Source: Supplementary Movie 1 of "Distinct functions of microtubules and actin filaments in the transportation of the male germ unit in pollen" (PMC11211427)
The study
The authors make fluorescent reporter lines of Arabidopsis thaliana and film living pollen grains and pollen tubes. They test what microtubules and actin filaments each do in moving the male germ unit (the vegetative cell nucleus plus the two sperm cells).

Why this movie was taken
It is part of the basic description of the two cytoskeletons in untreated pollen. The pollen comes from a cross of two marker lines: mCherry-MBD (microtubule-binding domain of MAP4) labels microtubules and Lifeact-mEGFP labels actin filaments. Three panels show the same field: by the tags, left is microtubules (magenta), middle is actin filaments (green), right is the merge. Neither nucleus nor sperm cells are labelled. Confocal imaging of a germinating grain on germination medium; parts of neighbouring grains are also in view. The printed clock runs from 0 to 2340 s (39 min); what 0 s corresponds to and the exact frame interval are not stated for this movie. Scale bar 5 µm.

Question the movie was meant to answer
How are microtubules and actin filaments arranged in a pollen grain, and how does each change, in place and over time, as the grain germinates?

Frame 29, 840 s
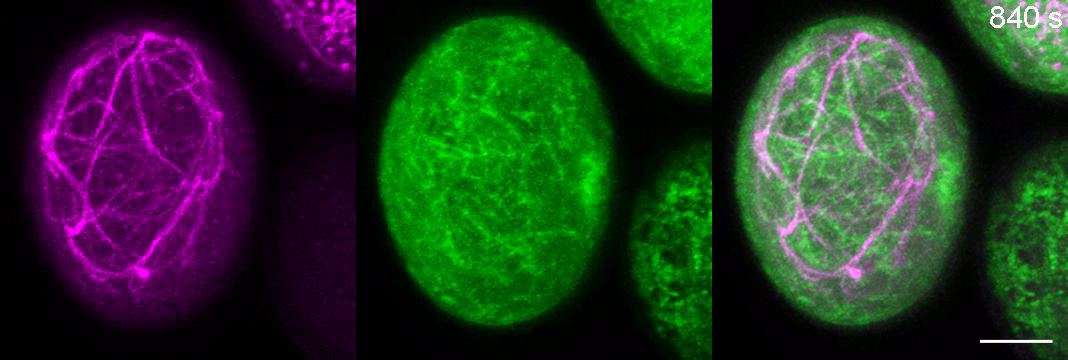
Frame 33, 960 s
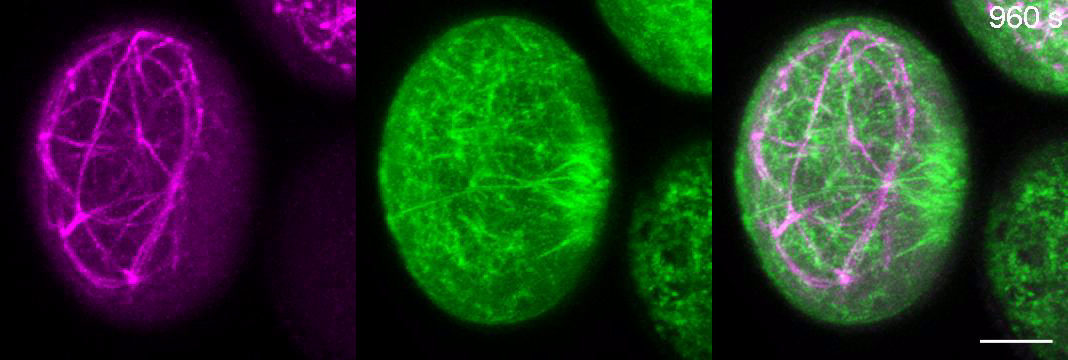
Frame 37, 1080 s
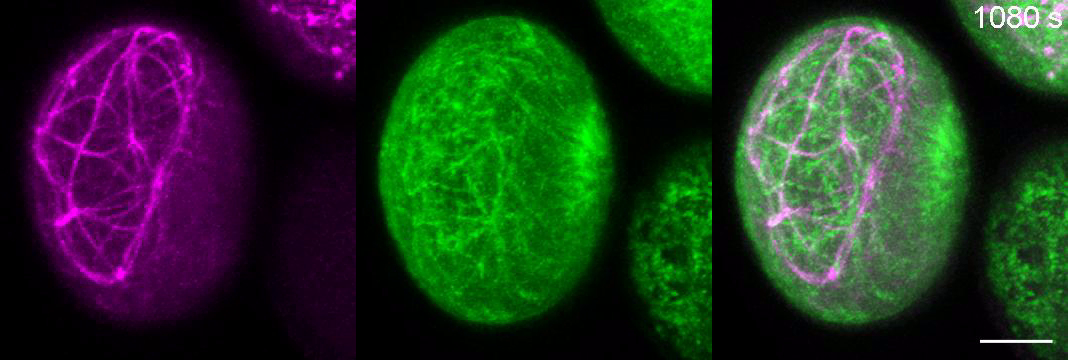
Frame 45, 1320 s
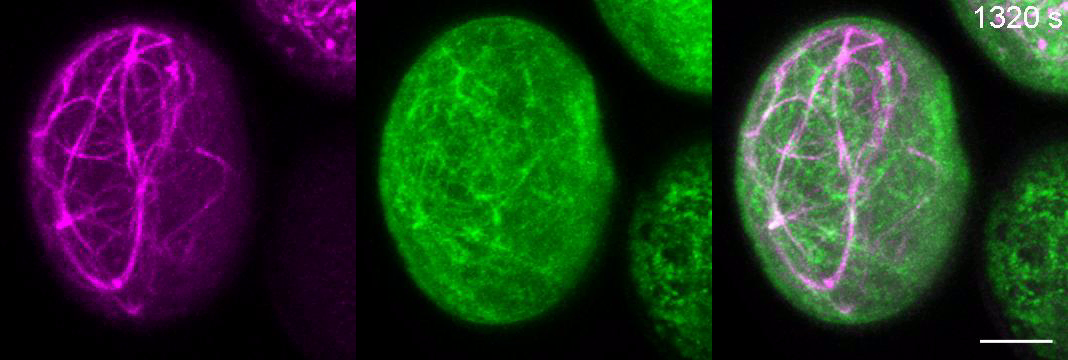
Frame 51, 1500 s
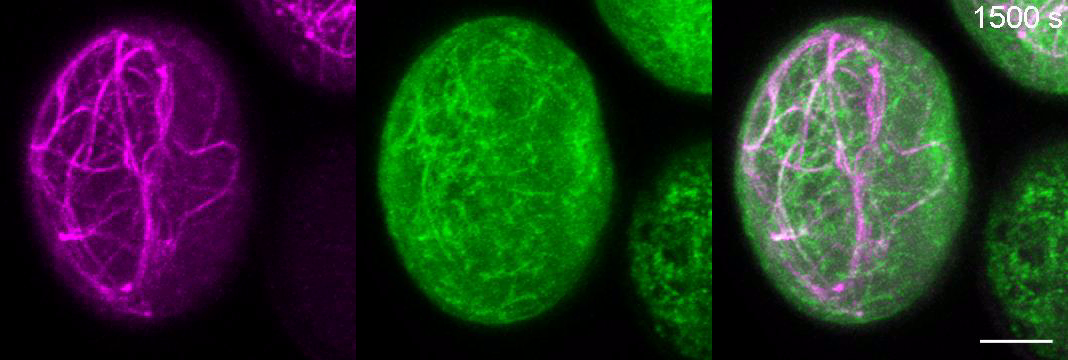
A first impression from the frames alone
The actin cap and the neighbouring microtubules seem to take turns at the germination site. In the frames, actin is strong at 900-1080 s while the cage cables withdraw. Actin is weakest at 1380-1440 s, when the microtubule loop extends to the cortex and links to the cage. Actin is low again at 1920 s, exactly when the V tip forms its brightest node. As actin returns at 2040 s, that node loosens and the lower arm frays. The earlier notes describe both series but not their inverse timing. In leaf pavement cells, ROP effectors are known to promote cortical actin in some domains and microtubules in others, with mutual inhibition. A similar switch at a pollen germination site is my inference. One exception weakens it: at 1740 s the cap is strong while the V stays pointed and engaged.

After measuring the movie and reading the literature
Actin and microtubules swap once, not in turns
In the one pollen grain filmed with both labels, actin gathers where the grain will sprout and the microtubule cage pulls away once; some microtubules later creep back, but repeated turn-taking could not be shown.

A pollen grain about to germinate must choose a spot on its surface. In this grain, the only one in the movies with both labels, the choice shows at 840 s, when actin brightens on the right flank. Over the next four minutes the microtubule cage draws away: filament signal falls from 8.0 to 2.2 while actin rises from 139 to about 220. This exchange happens once, in 1 of 1 grain, and is clear over the whole movie (r = -0.79, p = 0.015). It is also what the source paper reports and plots in its Fig. 2d and 2f.

The first reader proposed that the two then take turns. The single sightings hold: actin is low at 1380-1440 s and 1920 s, microtubules regrow, and the V tip is bright at 1920 s. The turn-taking does not follow. After 1260 s the two move in opposite directions in 6 of 14 intervals, no better than chance, and filaments are not below trend at any of the 3 later actin peaks. Both peak at 1560 s, and the V tip stays bright as actin returns at 2040 s. The late correlation is r = -0.11 (p = 0.39), with a median of -0.09 over 144 analysis choices.

This negative has limits. A true correlation of -0.7 would have been detected in 90 of 100 simulations, but -0.5 in only 46. Some late measures do lean the reader's way: detrended r is -0.29, two of three actin troughs have raised filaments, and two actin measures oppose the V tip over ten points. Strong alternation is therefore unlikely; weak coupling remains open.

Geometry points the same way. The main cage cable facing the cap moves inward almost steadily, about 4.9 µm from 780 to 2100 s, regardless of actin changes, while the returning V lies mostly below the later cap. The cable had also moved in and out before any cap appeared, so cage movement does not require one. Focus drift is unlikely from neighbouring grains. The edge invaginates by 0.8 µm before bulging, as the authors acknowledge.

Other movies cannot test the timing. Movie 7 has one actin pulse before the bulge and one beside it; Movie 2 has a microtubule dip around tube emergence.

Cause is untested throughout: no ROP sensor, no perturbation with both labels. Transient, shifting ROP activators are known at this site, but nothing here links them to microtubules. What remains new is a small microtubule return beside the cap in one grain; the main event is already in the paper.

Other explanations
1. ROP-effector mutual inhibition with repeated switching (first reader), about 5%. For: the single exchange; bright V tip with low actin at 1920 s; transient, biphasic, shifting GEF domains at germination sites. Against: opposite steps in 6 of 14, filaments not below trend at any of 3 late actin peaks, V tip bright at 2040 s; no ROP sensor or perturbation.
2. Weak or moderate local coupling after the first exchange, about 10%: not excluded, since r = -0.5 is detected in only 46 of 100 simulations.
3. Focus or z-range change, about 5%: neighbour sharpness unrelated to either series; not tested for the grain itself.
4. Edge geometry as main cause of the late actin brightening, about 10%: the upper flank retreats 12 px (0.8 µm) before bulging, an invagination the authors acknowledge. Strips followed the edge.
Separate question, the mechanism of the first retreat: making room, or squeezing by the actin structure, are the authors' own alternatives. Microtubules lagging actin by about 60 s fits both; the earlier inward movement without a cap fits neither alone. Not decided.

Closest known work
Nearest: PMC11211427 (opened; source): same grain, reports actin collar with cage retreat and plots it in Fig. 2f. Left as new: only the undescribed microtubule return beside the cap, in one grain; turn-taking is not shown.
PMC12043234 (opened, passages): GEF8/9/11 gather transiently (2-12 min), in two phases, with lateral shifts, at the Arabidopsis germination site. Same: transient, shifting polarity. Differs: GEF proteins; no microtubule dynamics in the passages read.
PMC4404733 (opened, passages): ARO1 vesicle peaks 3-20 min before germination; F-actin in the half opposite the site, unlike here; no two-colour microtubule data in the passages read.
PMC3317906 (opened, passages): ROP2-RIC4 promotes cortical actin in pavement cells; cites Fu 2005 for two antagonistic pathways; spatial, in another cell type.
Ruan et al. 2023, cited in peer review, not found and not opened.

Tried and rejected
Raw MBD mean in the cap strip: rho -0.19, a mean that includes out-of-focus haze. Sliding sectors: flank negative for 840-2100 s (rho about -0.4 to -0.6) but comparable positive scatter elsewhere, and no consistent sign for 1260-2100 s. Automatic V-tip tracking: rho -0.06 but it lost the tip at 1980 s; replaced by a fixed window. My earlier statement that both Movie 7 pulses precede the tube was wrong: the second follows a visible bulge.

